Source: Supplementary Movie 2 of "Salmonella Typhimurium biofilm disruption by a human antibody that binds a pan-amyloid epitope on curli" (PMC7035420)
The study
The authors grow S. Typhimurium biofilms, whose matrix is mainly curli amyloid fibres, with or without 3H3, a human monoclonal antibody that binds many amyloids, and examine biofilm structure.

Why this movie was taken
It is one of three bead-tracking movies (control, 3H3, anti-CsgA serum). The biofilm was grown on a glass coverslip for 72 h, here most likely with 0.5 mg/ml 3H3; the file description also mentions untreated, but only one panel is seen and it carries no treatment label. Red: 1 µm Crimson FluoSpheres beads, put on top of the biofilm for 10 min, then gently washed. Bacteria were stained with Syto9 (green), but no green bacterial signal is obvious in the two frames seen; the green lines and ticks are the outline and axes of a tilted 3D box. Confocal time-lapse, 63x; the text says beads were followed over 20 min. 9 frames, no printed clock; axis units are not given.

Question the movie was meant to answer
Where are the beads in this biofilm, and do they move over time, and in which directions?

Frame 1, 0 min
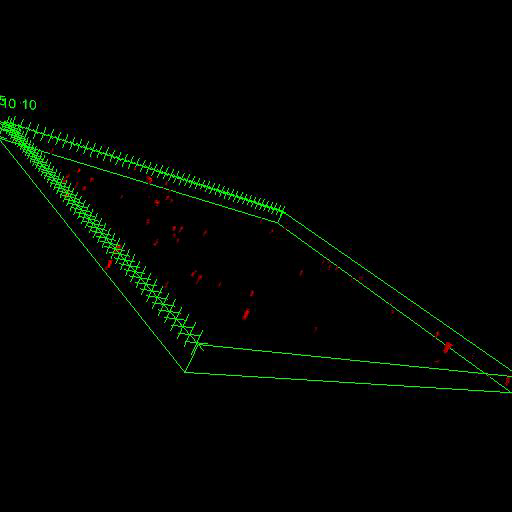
A 72-hour *Salmonella* Typhimurium biofilm is a community of cells held in a matrix they secrete themselves. From other work, the cells export CsgA subunits, which polymerise on the cell surface into curli amyloid fibres; together with cellulose and extracellular DNA, these tie neighbours together, anchor them to the surface and limit what can enter. The antibody 3H3, probably present here although the panel is unlabelled, binds amyloid and might disturb how fibres pack or bundle. The beads test this mechanically: at 1 µm they are about as wide as a bacterium, so a tight mesh should hold them at the surface or cage them, while a looser one should let them enter and shift. They cannot propel themselves, so any movement must come from thermal agitation, fluid flow, swimming cells or matrix that gives way.

After loading and washing, several dozen beads remain in the volume, probably held by matrix or cells. They are scattered unevenly, as singles, loose groups and a few brighter patches that are probably clumps. Many look stretched along the box's short axis, probably axial blur rather than bead shape. Without visible Syto9-stained bacteria marking the biofilm's surface, penetration cannot be judged, and one time point says nothing about mobility.

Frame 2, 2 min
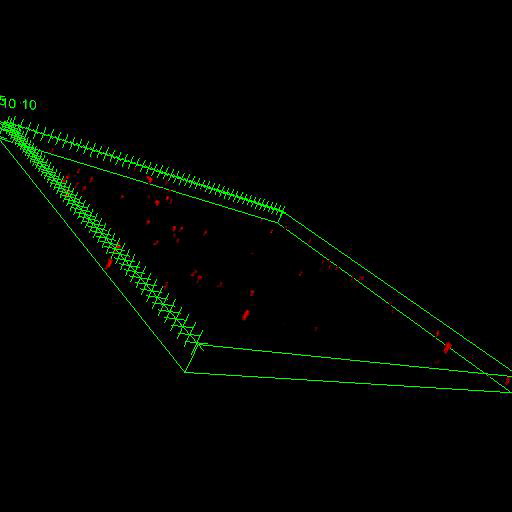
The biofilm is holding nearly all its beads in place over these two minutes. Singles, loose groups and the brighter clumps keep the same arrangement, with no shared drift that would suggest flow or a sliding matrix. That is informative because a free 1 µm bead in water would typically diffuse around 10 µm along each axis in this time, enough to scramble such groups. The beads are therefore probably stuck to fibres or cells, caged in matrix pores, or adhering to exposed glass; the frames cannot separate these. If 3H3 is present and has loosened the curli network, it has not freed most beads on this timescale.

A few very faint spots appear in the middle of the field and near its far edge, and one close pair changes outline slightly. These could be beads drifting into the imaged depth or rocking on a soft tether, but the changes are close to flicker, so I would not yet call them movement.

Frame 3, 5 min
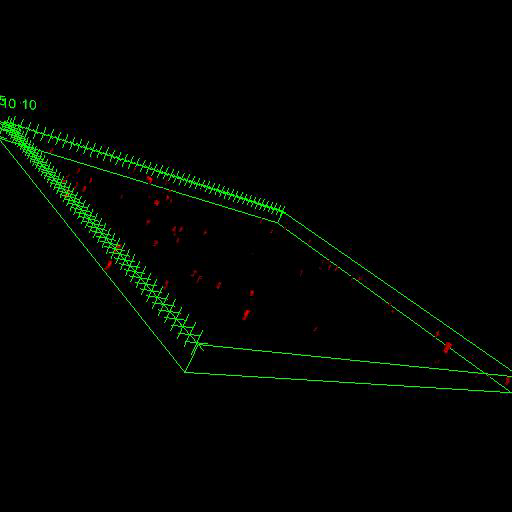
The biofilm still holds its beads in place. After five minutes the singles, groups and bright clumps keep the same arrangement, and none has clearly travelled or left. A matrix flowing like a liquid, or beads only loosely resting on it, should have begun to disturb this pattern, so firm attachment or tight caging remains the best reading.

The differences are in brightness and outline. One bead in the central groups and another near the front brighten, while a close pair and an isolated bead dim. Bleaching would dim them all. Small vertical shifts on a compliant tether could do this, but so could slight focus drift acting on beads at different depths. The broken outlines of a few beads might come from rocking between optical slices, though coarse slicing could look the same.

The faint mid-field spot from 2 min has nearly gone, which weakens my suggestion that it was a bead drifting in. Any loosening by 3H3 has therefore not produced visible bead travel so far.

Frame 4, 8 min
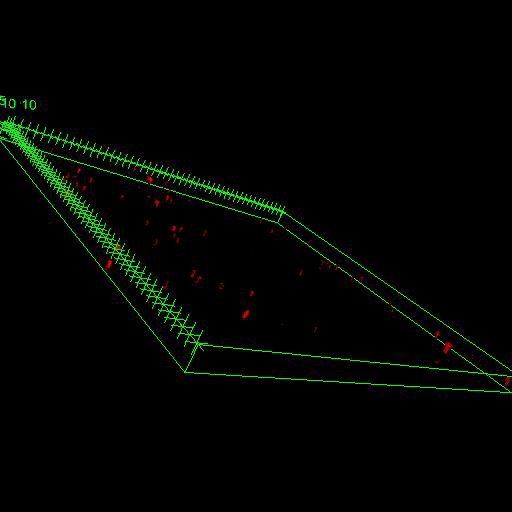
The biofilm keeps its beads anchored through eight minutes: the singles, the central cluster and the bright clumps hold their arrangement, with no common drift. The matrix therefore still behaves as a solid support, at least at the scale of a bead.

One bead, just beyond the close pair nearer the front of the field, now sits roughly half a bead-width farther from that pair and is dimmer. Its neighbours stay put, so focus drift or stage movement explains this less well; it could be rocking on a flexible fibre or shifting within a small pore. The step is close to the measurement limit, though, and needs to persist in later frames before it counts as movement.

Elsewhere, brightness changes in opposite directions: the close pair that dimmed earlier has recovered, while two beads beside the central cluster fade in place. This reversibility fits small vertical wobble or uneven optical sampling better than detachment. Two faint new spots are too weak to call arriving beads.

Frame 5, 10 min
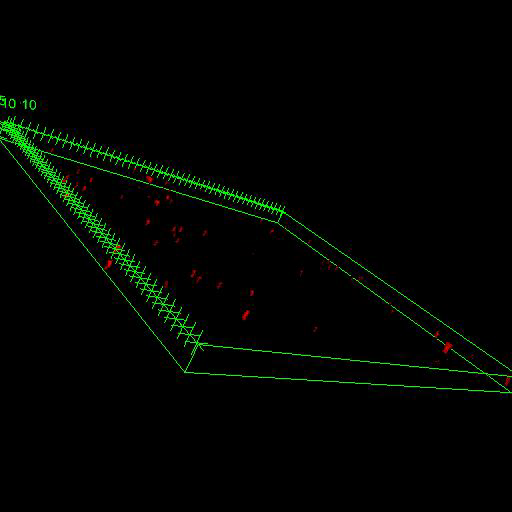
The biofilm continues to hold its beads at ten minutes, about halfway through the stated 20-minute follow-up: the same singles, groups and bright clumps remain in place, with no shared direction of travel.

The bead beyond the close pair, which seemed to step away at 8 min, is now back nearer the pair and brighter. The step did not persist, so it should not count as net movement. A bead rocking on an elastic fibre or confined in a small pore could return like this, but so could measurement error.

One bead beside the central cluster that had faded is now clearly brighter in almost the same place, while a bead within that cluster and another near the back dim. Fading therefore did not mean detachment, at least for the recovered bead. Small vertical wobble or uneven optical sampling remains likely. If 3H3 loosened the curli mesh, any extra freedom is too local or too small to produce clear travel here.

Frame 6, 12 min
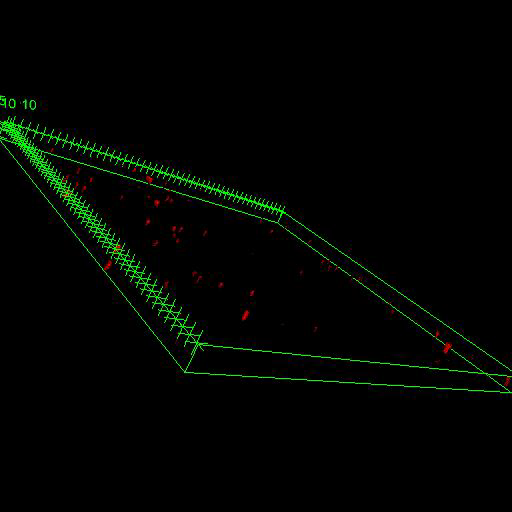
The biofilm still holds its beads at twelve minutes. Singles, groups and the large clumps keep their places, and no bead has clearly travelled or left.

The bead beyond the close pair again sits slightly farther from that pair, as at 8 min, after returning at 10 min. This back-and-forth fits confinement in a small pore or an elastic tether better than creep through a yielding matrix, which should accumulate in one direction. Its outline has also become more compact, however, so losing part of an axially blurred image could shift its apparent centre without the bead moving.

One member of the close pair is now dimmer and smaller, while beads in the central cluster look brighter and more compact in the same places. These opposite changes again suggest small vertical wobble or uneven optical sampling, not release. If 3H3 has loosened the curli mesh, these beads remain bound or caged; without visible bacteria, their depth in the biofilm is still unknown.

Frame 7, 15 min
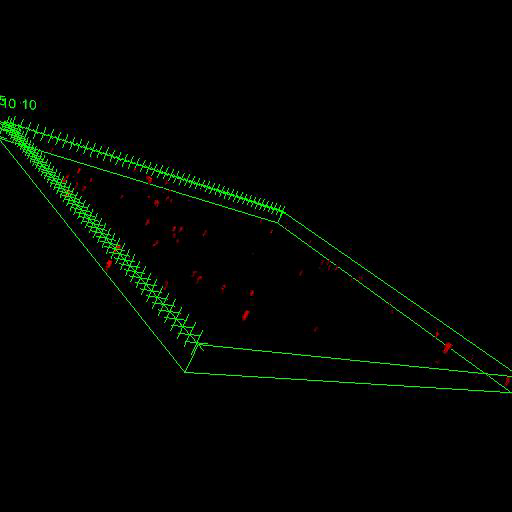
The biofilm still holds nearly all its beads, but one now shows the best evidence so far of real movement. The bead beyond the close pair lies farther from that pair than at 12 min, by roughly one bead-image width, while the pair and the nearby bright clump stay put. That rules out stage drift, and the step runs mostly across the box's depth axis, so vertical wobble or axial blur alone explains it poorly. Its stretched outline adds nothing to this: the stationary pair and clump are stretched along the same axis, so blur explains it.

The direction repeats the earlier, smaller outward shifts, which weakens my 12-min preference for simple back-and-forth confinement. The bead may be on a long, slack tether or hopping between pores under thermal agitation. A push from a swimming cell is less likely, because Salmonella in biofilms of this kind is reported not to make flagella (PMC7925071). A locally loosened curli mesh could allow the step, but one bead cannot implicate 3H3, and later frames must show whether the new position lasts.

Elsewhere, beads brighten or dim in place, as before.

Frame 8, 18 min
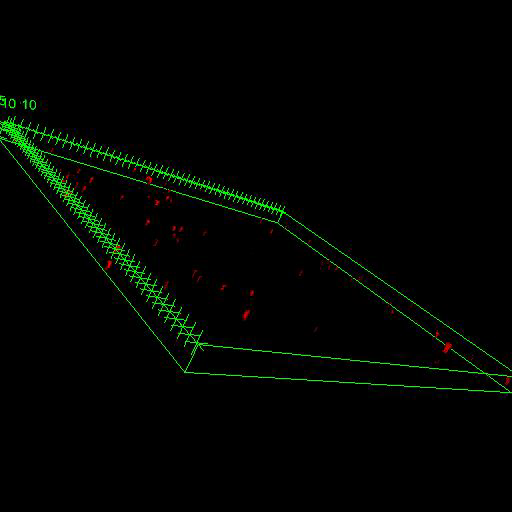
The biofilm keeps its beads anchored at eighteen minutes, close to the end of the stated follow-up. The bead beyond the close pair, which seemed to step outward at 15 min, stays at about that new distance, with a more compact outline. Staying there for one interval supports a real displacement and argues against steady creep or flow, which should have carried it farther. It has probably settled at a new attachment point or in a neighbouring pore, but a slack tether could still bring it back.

The close pair fades to thin outlines without shifting, as do two beads flanking the central cluster, while a few beads toward the back brighten or become more compact in place. These mixed changes again suggest small vertical wobble or uneven depth sampling rather than release. If 3H3 is present, the matrix, or exposed glass, still holds the beads firmly. One short step gives no common direction of movement.

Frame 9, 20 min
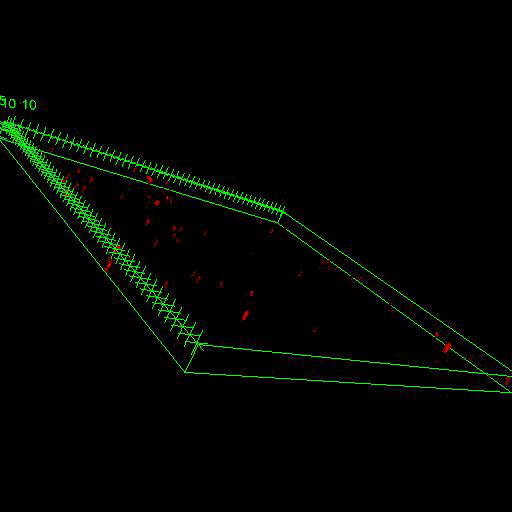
The biofilm ends the 20-minute follow-up with most of its beads where they began, so for nearly all of them the matrix, cells or exposed glass still acts as a firm anchor. The exception is again the bead beyond the close pair. It has stepped back toward the pair and the rear of the field by nearly a whole bead-image width, while the central cluster and the bright clump nearby stay fixed. This step is almost as long as the outward one at 15 min and opposite to it, and it leaves the bead about where it was at 12 min. My 18-min suggestion that it had settled at a new attachment point is therefore wrong: the excursion was reversible. A slack tether or a roomy pore, with the bead jostled by thermal motion, fits best; part of this last step runs along the depth axis, so a vertical shift may contribute.

One member of the pair brightens as the other thins, and a few beads near the far edge fade in place, probably from vertical wobble or uneven depth sampling.

Overall, motion is rare, local and without a common direction. Whether 3H3 loosened the curli mesh needs the control movie, and bead depth within the biofilm remains unresolved without visible bacteria.

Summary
The matrix of a *Salmonella* biofilm is known from other work to be a mesh of curli amyloid, cellulose and DNA that binds cells to each other and to their surface. A 1 µm bead, about as wide as a bacterium, tests whether that mesh holds or gives way. In a similar assay, curli-containing *S.* Typhimurium biofilms let beads move very little, and curli mutants let them move more (PMC7925071). Here the biofilm, probably treated with 3H3, held nearly every bead for 20 minutes: of 27 bead images clear of the box lines at 0 min, 25 were still matched in place at 20 min, whereas free beads would have scattered. The beads are therefore probably stuck to fibres, cells or glass, or caged in pores.

One bead near the front behaved differently. It seemed to shift slightly at 8 min and returned by 10 min, stepped away from a neighbouring pair by about one bead-image width at 15 min, stayed out at 18 min, and by 20 min had come back to about its 12-min position. Its neighbours stayed fixed, so this is probably a reversible excursion on a slack tether or in a roomy pore. Other beads brightened or faded in place, in opposite directions.

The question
The movie answers this partly. Laterally, the beads are scattered unevenly across the field in groups and clumps at every time point. Whether they lie on the biofilm, within it or on the glass cannot be told, because no bacteria are visible to mark its surface and axial blur hides depth. For movement the answer is clearer: nearly all beads stay put, with no common direction, and one bead moves out and back by about one bead-image width. Small vertical movements remain unresolved.

The companion movies show that this kind of imaging can reveal mobility. In the anti-CsgA movie only about a quarter of the beads (7 of 31) are matched in place from first frame to last, and the rest have shifted, left or been replaced. In the control movie most beads also stay put (16 of 25), with much of the change in the first interval. The present biofilm therefore behaves like a firmly holding one, and this movie alone gives no sign that 3H3 freed beads. Each condition is one field, however, the movies are not matched in bead depth or encoding, and the treatment shown here needs confirming.

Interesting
One bead moves while close neighbours do not. This could reveal a soft or open pocket in an otherwise firm matrix. I am moderately sure it moved and unsure why. Swimming cells are an unlikely cause, since *Salmonella* in such biofilms is reported not to make flagella, and bead motion in that assay was mostly Brownian (PMC7925071). Faster imaging with stained cells and curli would show whether the bead jitters inside a pore or swings on a tether.

Some beads fade and recover in place; one member of the central cluster is hard to see at 5 and 10 min but distinct again at 15 and 20 min. Elastic vertical wobble could do this, but my confidence is low, since slicing, focus drift or image compression could too. Finer z-steps, with glass-fixed beads as a reference, would test it.

Beads are patchy from the start. Sticky, curli-rich sites or open channels might capture them, but clumping before loading is equally plausible. Mapping beads against a curli stain, in wild-type and *csgA* mutant biofilms, with pre-dispersed beads, would distinguish these.

